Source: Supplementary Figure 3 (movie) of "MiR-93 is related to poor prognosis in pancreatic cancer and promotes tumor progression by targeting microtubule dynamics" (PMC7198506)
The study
The authors delete miR-93 with CRISPR/Cas9 in human pancreatic cancer cell lines, overexpress it in a non-tumour pancreatic duct cell line, and test what this does to cell shape, growth, the cell cycle, migration and invasion.

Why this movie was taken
It is the control recording of a pair; the other shows PANC-1 cells lacking miR-93. Here the cells are PANC-1 control cells, which still make miR-93, growing in culture. It is live-cell imaging in greyscale transmitted light, with no visible fluorescent marker or colour code. There is one field of view and one panel, with no printed clock, labels or scale bar. The paper gives a recording period of 15 h; with 309 frames, that would be roughly 3 min per frame if evenly spaced (our estimate). The pixel size is not given in the main text.

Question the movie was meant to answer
How do control PANC-1 cells behave over the recording, and do any of them divide, and if so how often?

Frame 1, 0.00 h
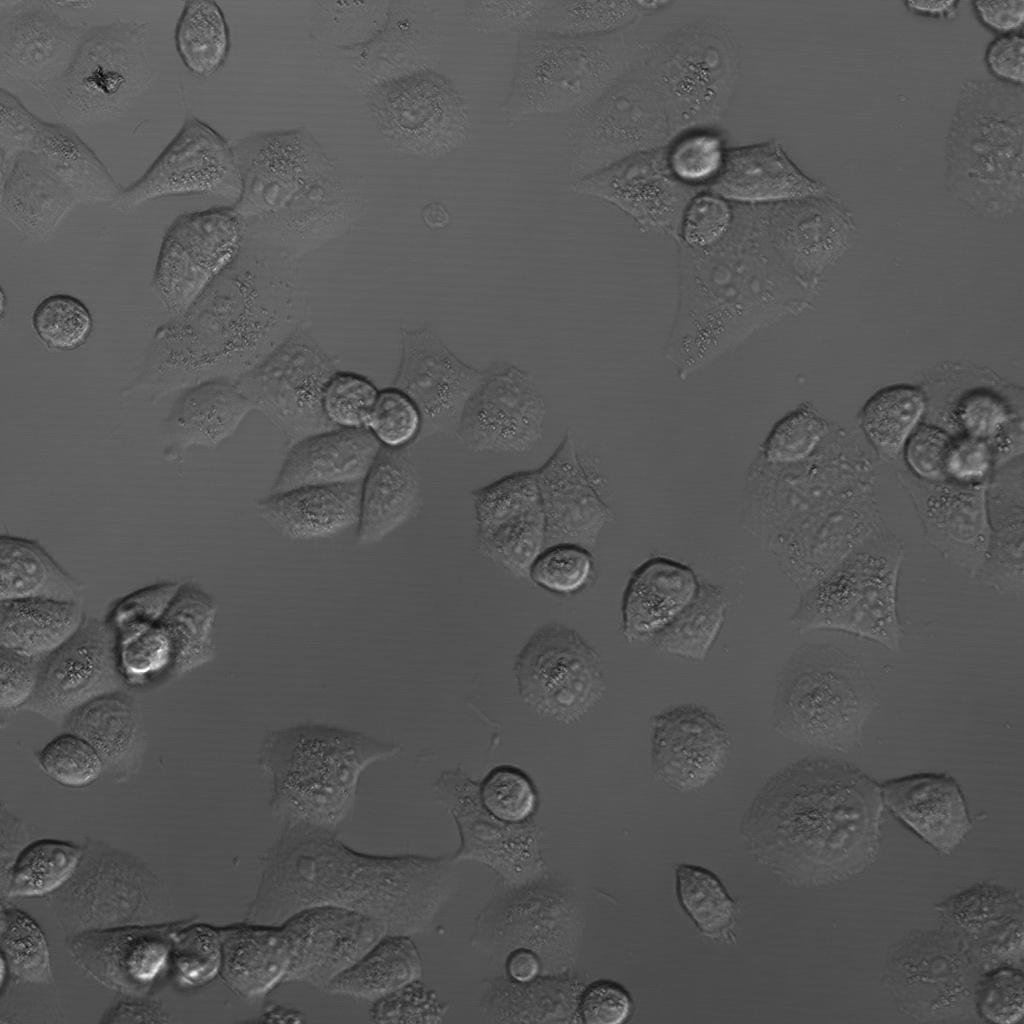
PANC-1 cells come from a human pancreatic ductal carcinoma. They carry mutant KRAS and p53, which in other work sustain growth signalling and weaken checkpoints, and these controls still make miR-93. Each cell grips the dish through integrin adhesions, pushes out actin-driven lamellae, and can hold its neighbours through cell-cell junctions. To divide, an adherent cell normally loosens its adhesions, stiffens its actomyosin cortex and rounds up, giving the spindle room, then splits and respreads as two daughters. With a doubling time often quoted near two days, perhaps a quarter of the cells might divide in 15 h. The recording tests that baseline against cells without miR-93.

The culture is now sub-confluent and mixed. Some cells sit alone, but many form small islands with tight shared borders, so the population keeps an epithelial habit with open space to spread into. Many cells are thin and widely spread, with visible nucleoli and granules or vesicles around the nucleus, which fits interphase. Others are compact and refractile because they are thick. Two touching round cells near the middle of the field could be new daughters, but rounded cells may equally be entering mitosis, poorly attached or dying. One frame cannot separate these; respreading or splitting would.

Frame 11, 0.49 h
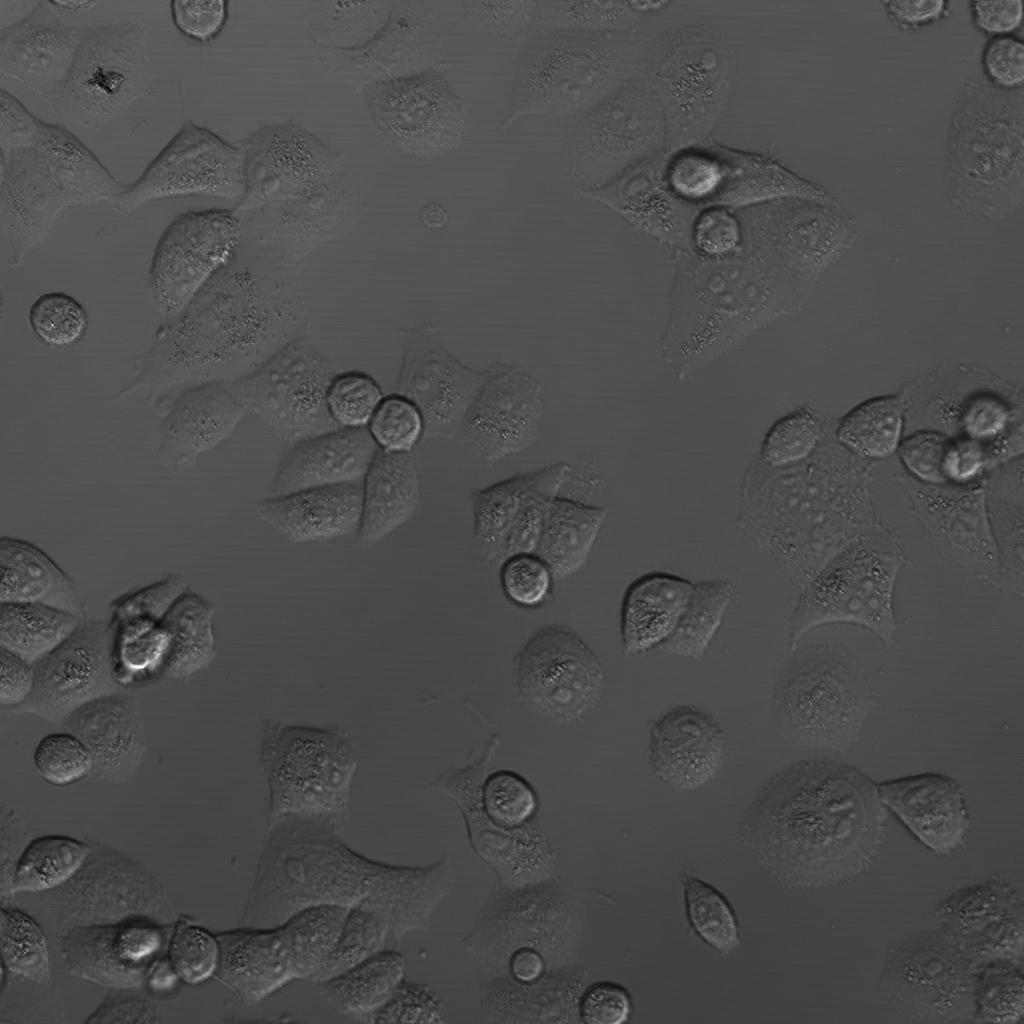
The PANC-1 cells are remodelling their edges within half an hour, while I see no cell split. In the small central island, one cell withdraws its tall pointed corner and both partners redraw their outlines, with a thin lamella left at the upper margin. The rounded cell beneath them shifts along their edge and becomes more nearly spherical. Lower down, a spread cell pulls in its side arm, and a neighbouring long extension no longer reaches the cell it had touched. Probably adhesions are releasing at some edges and actomyosin is pulling them in, while actin polymerisation pushes out others. At the right-hand cluster, a compact cell edges away from its partner and becomes more angular, which suggests it is gaining grip on the dish.

The touching round pair remains round and distinct. Without respreading, daughter identity is still unproven, although half an hour may be too short to exclude it. The other rounded cells have not divided either, so rounding alone should not be counted as mitosis.

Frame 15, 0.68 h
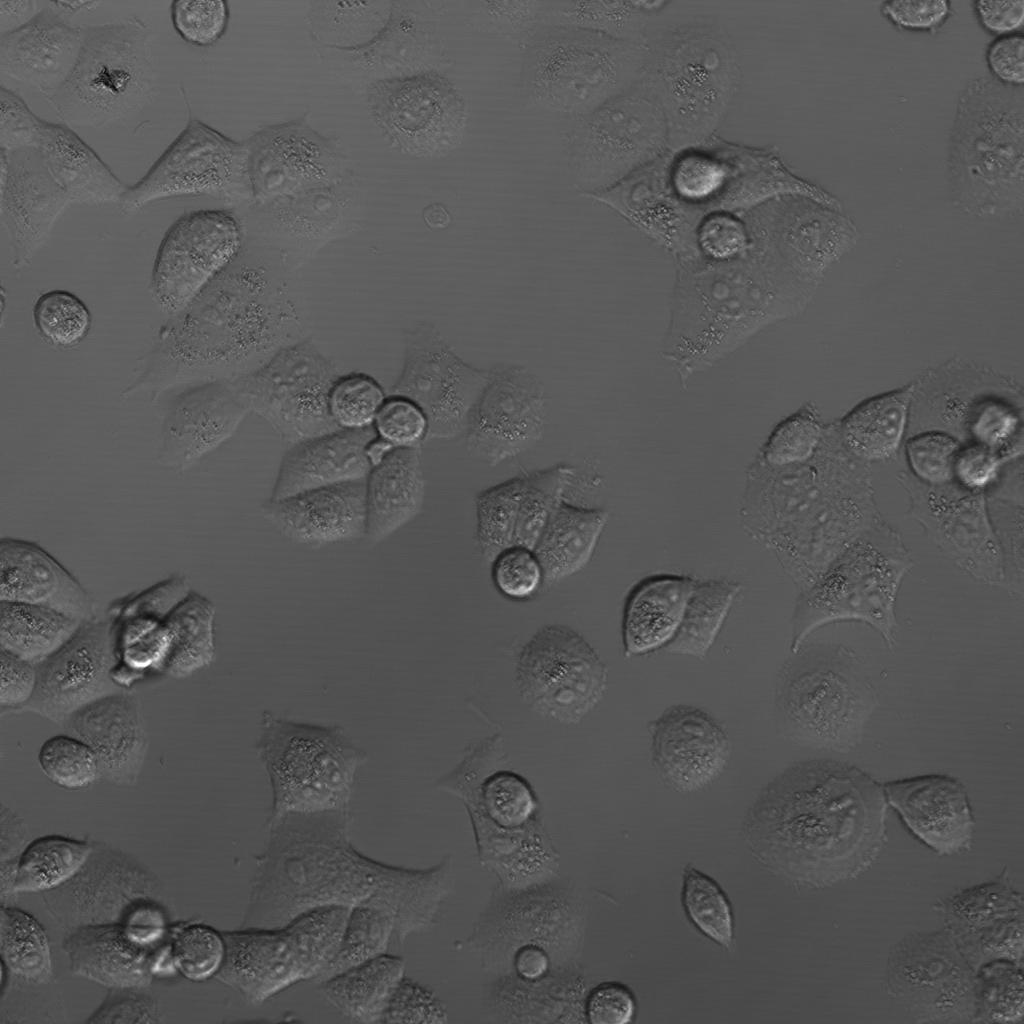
One member of the central touching pair is now reaching for the dish or its neighbours. From about 0.54 h, the lower round cell sends a short process into the notch between the two flatter cells beneath it. The process persists and by 0.68 h ends in a small, broad foot. Its growth over several frames fits an actin-driven protrusion gaining grip better than a single bleb, which in other cells usually retracts within a minute or two. The cell may be starting to respread after division, but a loosely attached cell settling down would look similar. Its partner remains round, so their sisterhood is still unproven.

Other rounded cells differ in behaviour. The one below the small central island slides along that island's edge while staying spherical, probably through weak, shifting contacts. Near the left-hand island, another becomes oval and less refractile, suggesting slight flattening. I see no furrow or split, so no division can be counted here.

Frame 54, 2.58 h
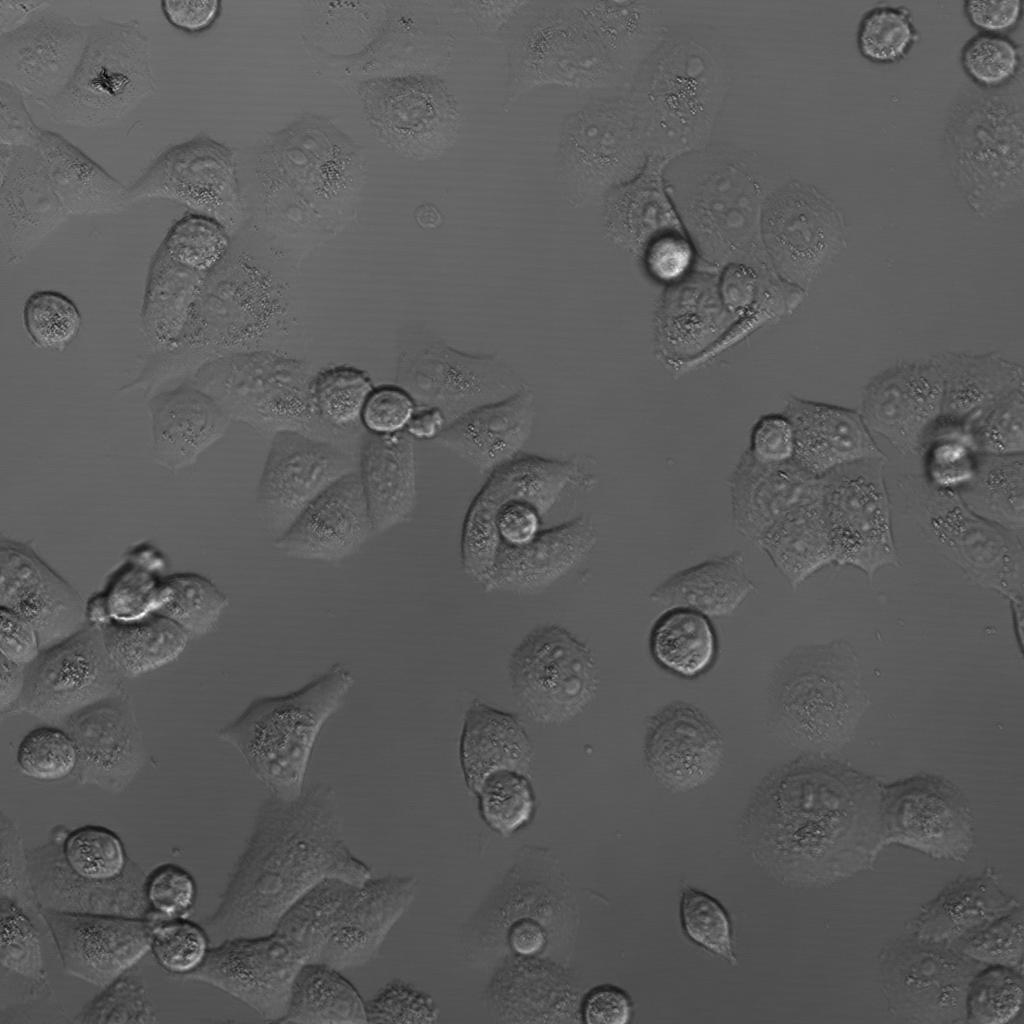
One cell now makes a plausible bid for mitosis. The teardrop-shaped member of the isolated pair right of centre pulls in its points, becomes spherical by 1.66 h and stays so. Cortical actomyosin tension and adhesion loss probably drive this, but about an hour later I see no furrow. The lone spindle-shaped cell shows why caution is needed: it is round at 1.66 and 1.95 h, then regains its pointed ends without dividing.

The central touching pair stays round, and the foot I read as possible respreading is gone by 0.97 h; a new lobed process appears only near 2.5 h. Daughters usually respread sooner, so recent division now looks less likely.

Contacts are also changing. Two cells of the small central island curve around the round cell that slid up between them. It may be lying over them or being enclosed, as in entosis; this view cannot tell. No division is yet clear.

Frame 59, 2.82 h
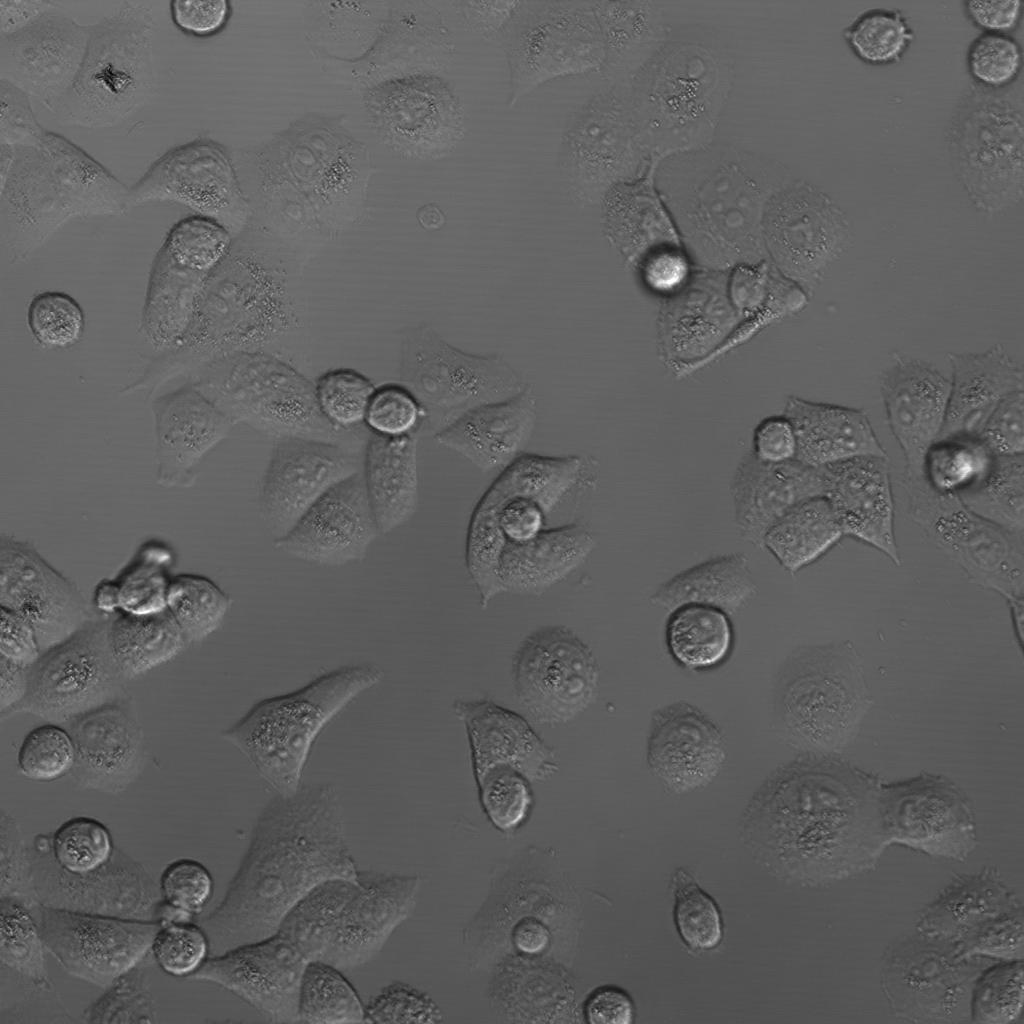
The right-hand island is tightening, probably through actomyosin contraction along its margins. From 2.68 h its lowest cell draws in a ragged outer fringe, thickens and gains crisp borders, while the free edge shared with its neighbour becomes a smooth concave arc between anchored corners. A cell of the adjoining cluster narrows at the same time, opening a gap between the groups. The lowest cell could be starting to round for mitosis, but it remains angular, so contraction alone explains it.

The former teardrop cell stays spherical without a furrow. A small round body inside may be a nucleolus; if so, its nucleus is probably intact and it is not yet in metaphase.

The lobed process on the central pair, seen at 2.58 h, vanishes within about three minutes, so it was more likely a bleb or loosely attached fragment than respreading. Elsewhere, the lone spindle cell withdraws its lower tail but keeps the upper one. No division is visible.

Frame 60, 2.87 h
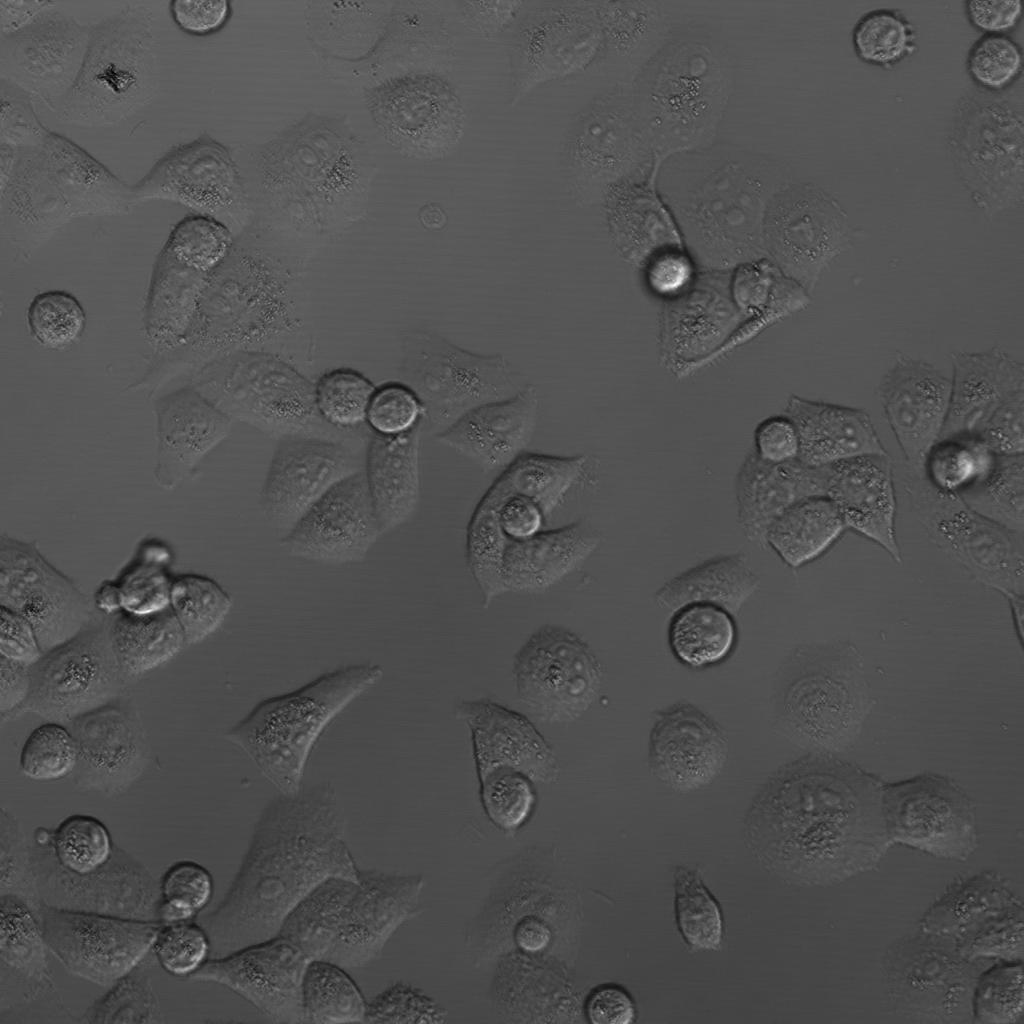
The cells make only small adjustments in these three minutes, and none divides. A slight shift of the whole field and a change in focus account for much of the apparent movement, including around the central round pair, which stays two distinct spheres with no new process.

The lowest cell of the right-hand island continues the contraction noted at 2.82 h. Its border with the cells above is now a thicker, more sharply defined arc, so it is probably bulging upward as its cortex tightens. It still keeps pointed attachments at its free edge, so mitotic rounding remains only a possibility.

The isolated round cell near the upper right rearranges its small surface knobs, which were scattered around it and now sit mainly on one side. Such quick turnover suggests blebbing, in which cortical pressure pushes out membrane and actomyosin then retracts it. Blebbing can accompany poor attachment, mitosis or early death. The former teardrop cell stays spherical, with no furrow.

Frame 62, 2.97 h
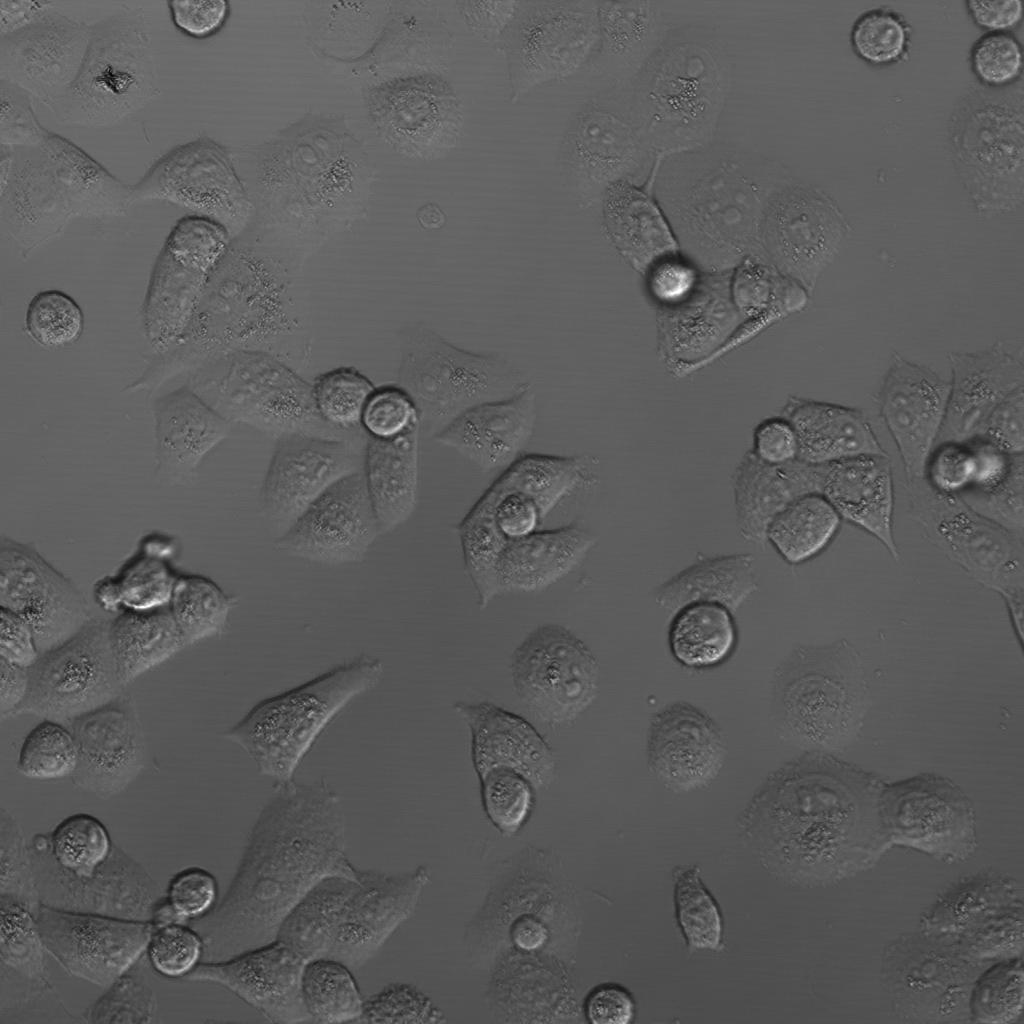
The lowest cell of the right-hand island is pulling into a compact block, which makes mitotic rounding more plausible than at 2.82 h. Over six minutes its footprint shrinks, its borders sharpen nearly all round, and the corner it shared with its right-hand neighbour pulls back, leaving that neighbour's pointed tail anchored alone. Cortical actomyosin is probably tightening while adhesions let go. It still has blunt corners, so contraction without division remains possible.

Tension also rises in the upper group, where the cell above the bright sphere narrows and gains crisp edges. A smooth dome at the right tip of the triangular cell below is not new: it stood there at 2.73 to 2.82 h, was less distinct at 2.87 h and is clear again at 2.97 h. It may be a bleb held out by cortical pressure, or part of the compact cell beside it.

Two bright bodies beside the right-hand island now lie more clearly side by side. The second was already there, blurred, at 2.87 h, so they more likely shifted apart than divided. The former teardrop cell stays spherical without a furrow, and no division is visible.

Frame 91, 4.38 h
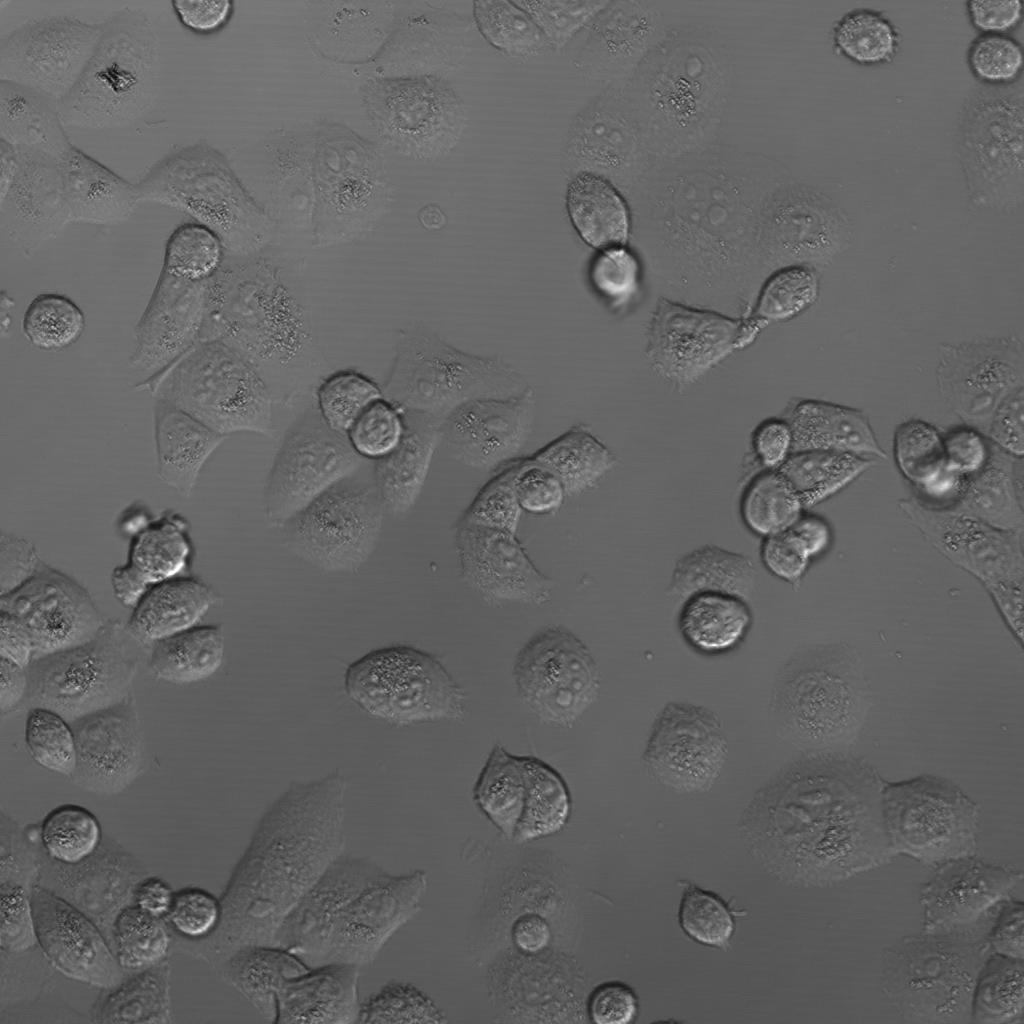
The first clear cytokinesis takes place in the right-hand island: its lowest cell, which I had left undecided between contraction and mitosis, was entering mitosis. It is spherical by 3.21 h, with a faint central band that is probably the chromosomes aligned at metaphase. It elongates with blebbing poles by 3.80 h, is cleft at 3.90 h and forms two round bodies by 3.99 h, so anaphase and furrowing by the actomyosin ring fit within about 15 minutes. By 4.38 h one daughter extends a pointed corner, probably regaining adhesion. Whether the bridge between them has been cut cannot be seen.

Its left-hand neighbour may be next. It pulls in its thin lamella from about 3.5 h, is round by 3.90 h and now shows a similar faint band, but has not split. The former teardrop cell is undivided and shows corners at 3.6 and 4.1 h, so it looks less like a normal mitosis.

In the upper group, the compact cell beside the dome moves into that tip and now stays tethered by a narrow neck, so the dome was probably part of it. This is separation of two existing cells.

